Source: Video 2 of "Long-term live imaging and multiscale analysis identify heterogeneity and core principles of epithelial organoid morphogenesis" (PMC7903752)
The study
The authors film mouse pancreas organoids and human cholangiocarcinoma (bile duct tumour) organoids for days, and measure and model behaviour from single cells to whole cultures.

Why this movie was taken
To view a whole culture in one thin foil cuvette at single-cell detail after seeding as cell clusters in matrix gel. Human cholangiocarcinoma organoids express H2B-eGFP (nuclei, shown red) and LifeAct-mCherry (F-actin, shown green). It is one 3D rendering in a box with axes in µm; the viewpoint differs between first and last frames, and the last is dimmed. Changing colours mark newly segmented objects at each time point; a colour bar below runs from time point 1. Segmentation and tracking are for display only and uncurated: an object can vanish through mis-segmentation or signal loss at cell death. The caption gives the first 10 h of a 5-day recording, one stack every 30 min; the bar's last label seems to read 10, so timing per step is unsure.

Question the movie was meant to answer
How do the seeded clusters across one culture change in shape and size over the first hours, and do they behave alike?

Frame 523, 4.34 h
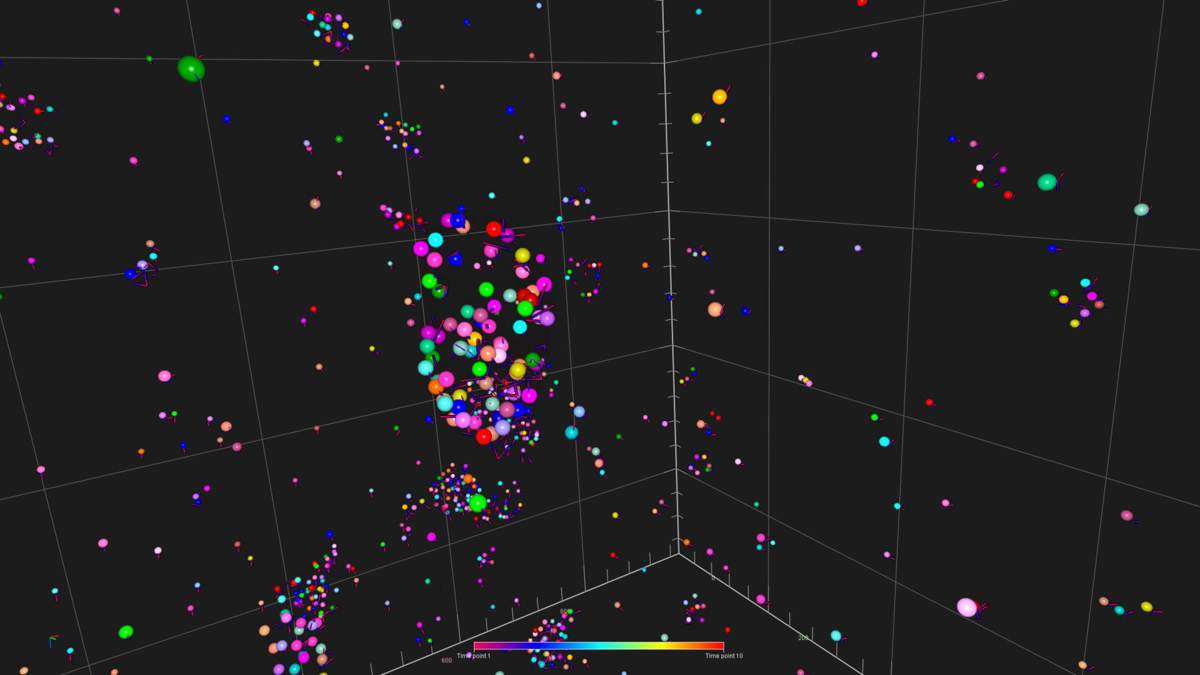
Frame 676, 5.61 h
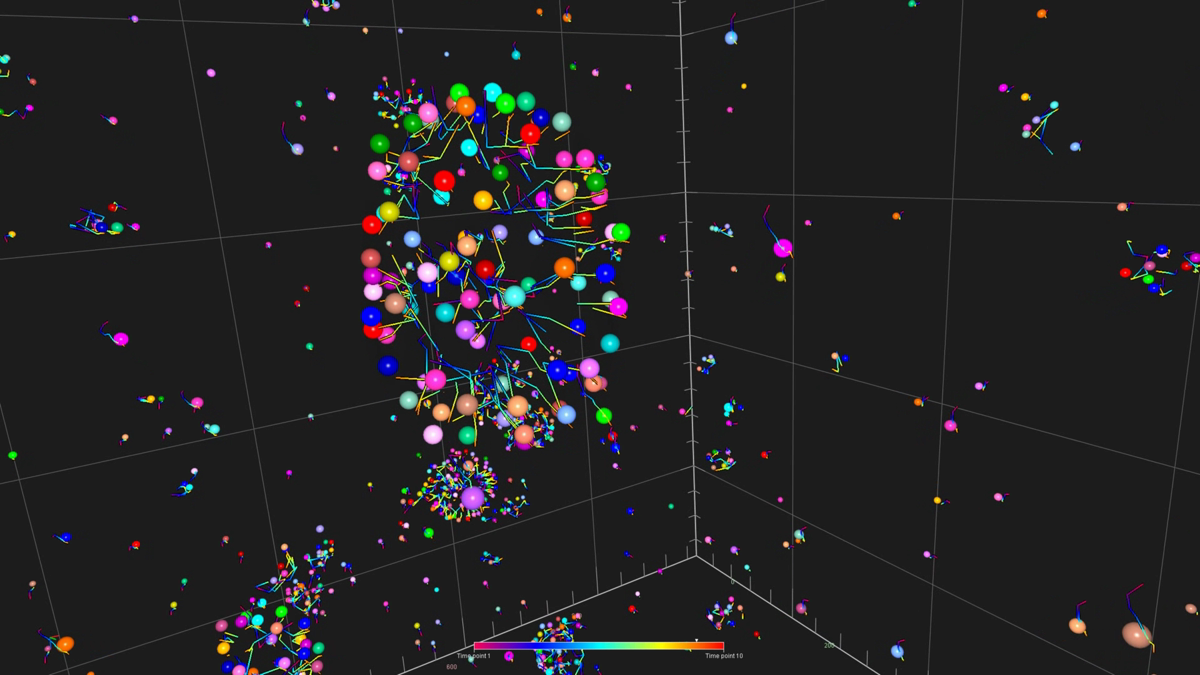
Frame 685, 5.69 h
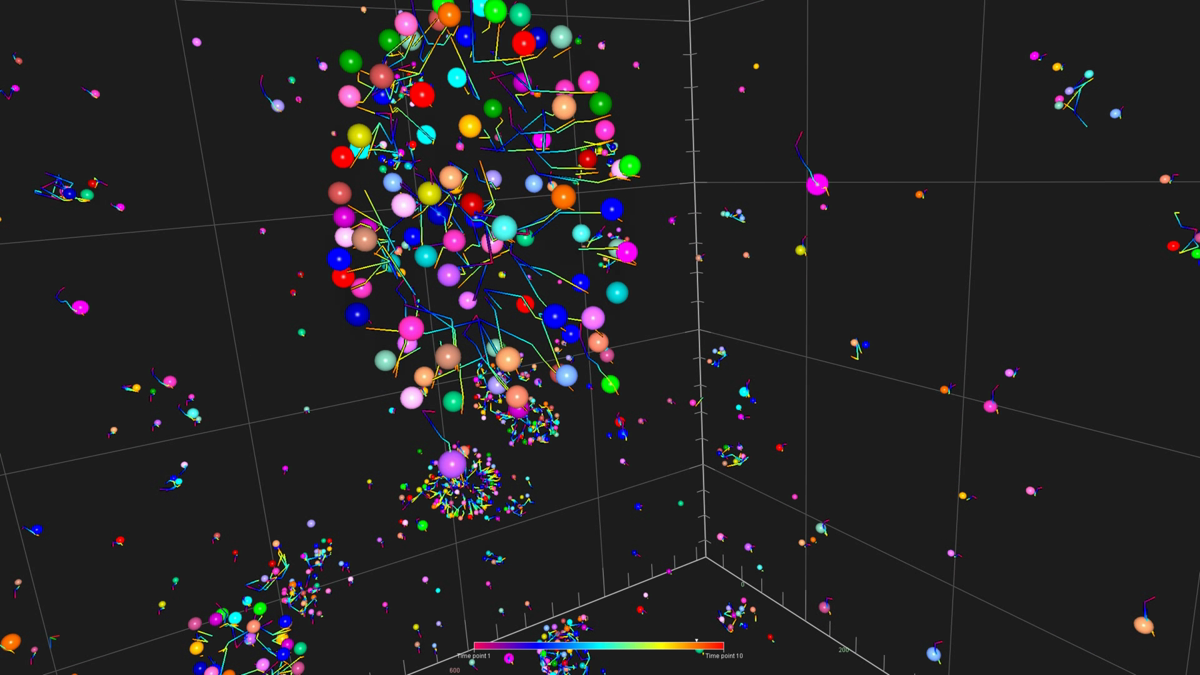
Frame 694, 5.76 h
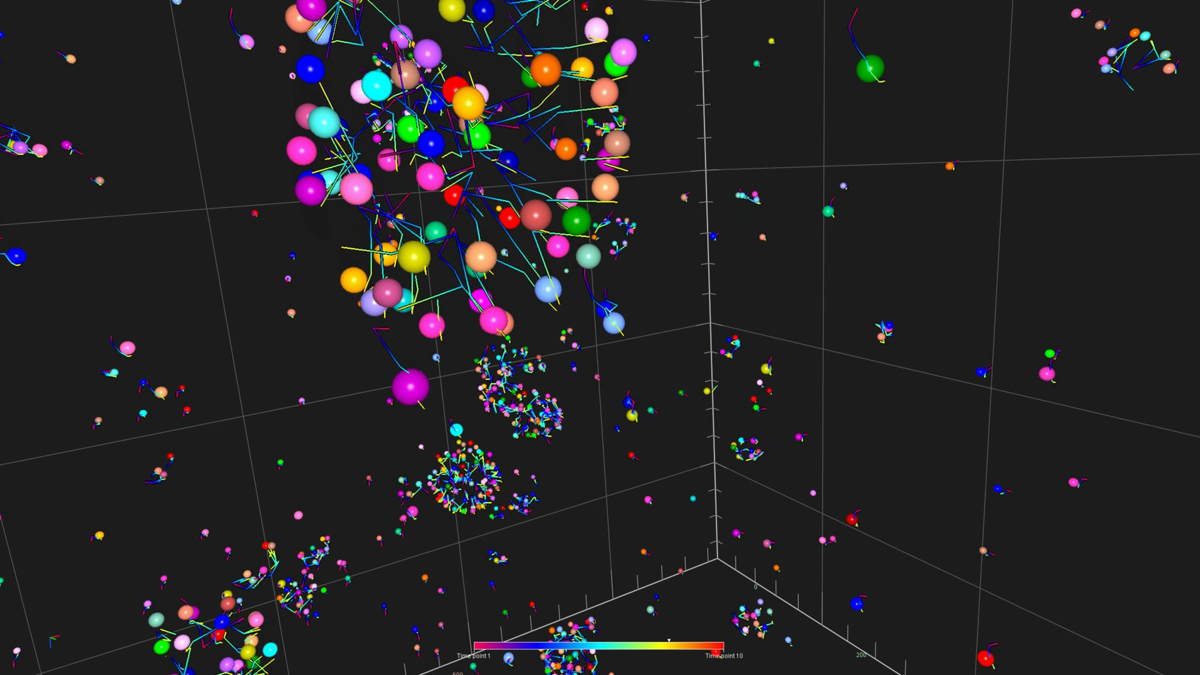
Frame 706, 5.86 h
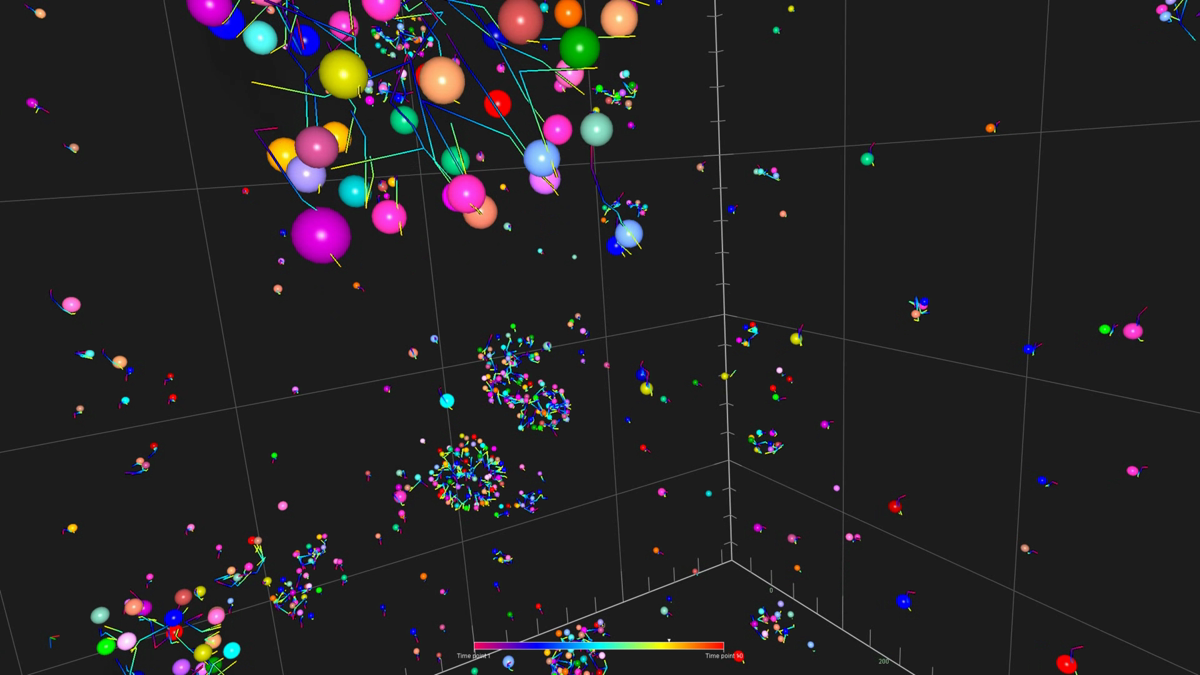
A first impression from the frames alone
One organoid tightens, holds, then inflates, with its cells changing direction at about the same time. Seen: with the view nearly still, the nuclei draw in by more than a quarter in width between time points 1 and 2 and stay packed until about time point 5. They then move apart at each step to about 1.8 times the tightest width, with little rise in marker count. Many tracks are bent: early segments lie inside the group, while late segments run outward on opposite flanks. Cells on different sides therefore appear to switch within the same few steps. Known: a sealed epithelial shell shares one luminal pressure, so its wall should move together. Inference: the plateau could be the time needed to close junctions and polarise, and the bend could mark sealing. A leaking preformed lumen that collapses and then refills would look similar, and contraction and deflation are not separated here.

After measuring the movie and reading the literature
A seeded organoid shrinks, pauses, then inflates
One freshly seeded bile-duct tumour organoid pulls its cells together, stays compact for a few imaging steps and then swells to nearly twice its narrowest width, a sequence the authors already describe, while the claim that its cells all turn around at the same moment could not be tested.

The question that would have made this finding new, whether cells all round the organoid turn from inward to outward in the same step, cannot be answered from this rendering. Following single nuclei was the needed test, and both ways of doing it failed their own controls. A cavity section, luminal dye and junction marker are not available either. Sealing, polarity and pressure are therefore untested.

What is seen is simpler. In the one cluster the camera closes in on (1 of 1), the nuclei draw together, stay packed and spread. The view is still while the recording steps through ten time points. Nuclear width runs 140, 114, then 102-108, then 123, 134, 167, 184, 200 px. The first step is a fall of 19%, not more than a quarter, and about 27% is reached by the third point. The actin area of the blob at that position agrees in sequence, 412 to 348, flat, then 614-620, although its width hardly narrows in that view. Background nuclei move only a few pixels per step, with the caveat that they lie at other depths.

How common is it? Among 72 actin blobs tracked in this culture, 29 shrank by over 15%, 10 rebounded by over 30%, and 3 did both, this one included. Most are too small to measure well, so I claim no frequency. In Video 1, four clusters picked by eye all shrank and two clearly re-inflated; automatic tracking found none of 15, having missed a visible case. One mouse organoid in Video 8 shrank and then tripled in projected area.

Do the axes turn together? In five objects elsewhere the short axis turned first in three, both turned together in one, and in one the long axis grew from the start. One of the three differs by only one or two steps. That leaves synchrony open. In the named cluster the width minimum is spread over time points 2-5 and the height minimum falls mostly at 5.

The likeliest account is ordinary: a piece of a split organoid contracts, rounds up and fills with fluid. Bright internal actin lines at 0 h in Video 1 leave room for refilling of a collapsed lumen. The paper already reports contraction, lumen formation and expansion in its text and in this very caption, and shows early contraction in Fig. 1. What remains is a rough plateau length for one cluster. I judge it real, ordinary and in print.

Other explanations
1) A collapsed pre-formed lumen refills after the fragment closes (about 50% as the specific mechanism; compatible with the best explanation). For: bright internal LifeAct lines at 0 h in Video 1 clusters; clusters come from the splitting procedure; the paper describes later collapse and re-expansion. Against: no section or dye; the lines may be folds; not seen in the named cluster.
2) Plateau is time to seal and polarise and the bend marks sealing (about 20%). For: a delay exists. Against: no junction or leak reporter, turning unresolved, slow filling without sealing fits equally.
3) Synchronous axis reversal versus lag, in five measured objects. Short axis turns first in 3 (Video 8, frames 41-49 against about 81; C, 0.5-1 h against 1.5-2 h; E, 0.5-1 h against about 2-3 h); same time in 1 (B, about 2 h); in 1 (D) the long axis grows from the start while the short axis shrinks. C differs by only one to two steps and B supports a common turn, so these objects neither establish nor exclude synchrony as a rule.
4) Gel drift or compaction (under 5%). Against: small background drift; median isolated blob 0.97-1.01 of start. Caveat: depth differs.
5) Camera or segmentation artefact (under 5%). Against: static view frames 505-649, actin area agrees.

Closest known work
Nearest opened: PMC7903752 (the source), same movie and same sequence; it gives no plateau length or reversal timing in what I read. PMC12238380 (passages opened): lumen nucleation and pressure-led fusion in MDCK cysts and pancreatic spheres, effect of starting cell number; no fragment contraction in passages read. PMC9388485 (passages opened): light-sheet tracking of intestinal organoids; no such sequence in passages read. Abstract only, not opened: PMC12807866 (permeability and lumen pressure in pancreatic organoids), PMC8872179 and PMC8664257 (Hydra strips fold to spheroids; inflation-deflation). Left as new: only rough plateau numbers for one cluster; no new mechanism.

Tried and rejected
Affine/nearest linking: control no better in most early steps. Track-colour linking: wrong-hue control equal or higher in several steps. Track colour against radius by flank: inconsistent, e.g. left flank 37, 53, 60, 84, 56, 51, 50, 53, 75 px; contaminated by shading and hue overlap, not used. Blob census: 3 of 72 do both phases. Video 1 automatic tracking: 0 of 15 do both, but it failed to find a visible positive. Fixed boxes were picked by eye, so they give no frequency; D fails after 4.5 h and E after about 5.5 h. Whether Videos 1 and 2 show the same culture is unsettled. My earlier statement that Video 1 and 8 axes argue against synchrony was too one-sided and is narrowed to the 3/1/1 count.

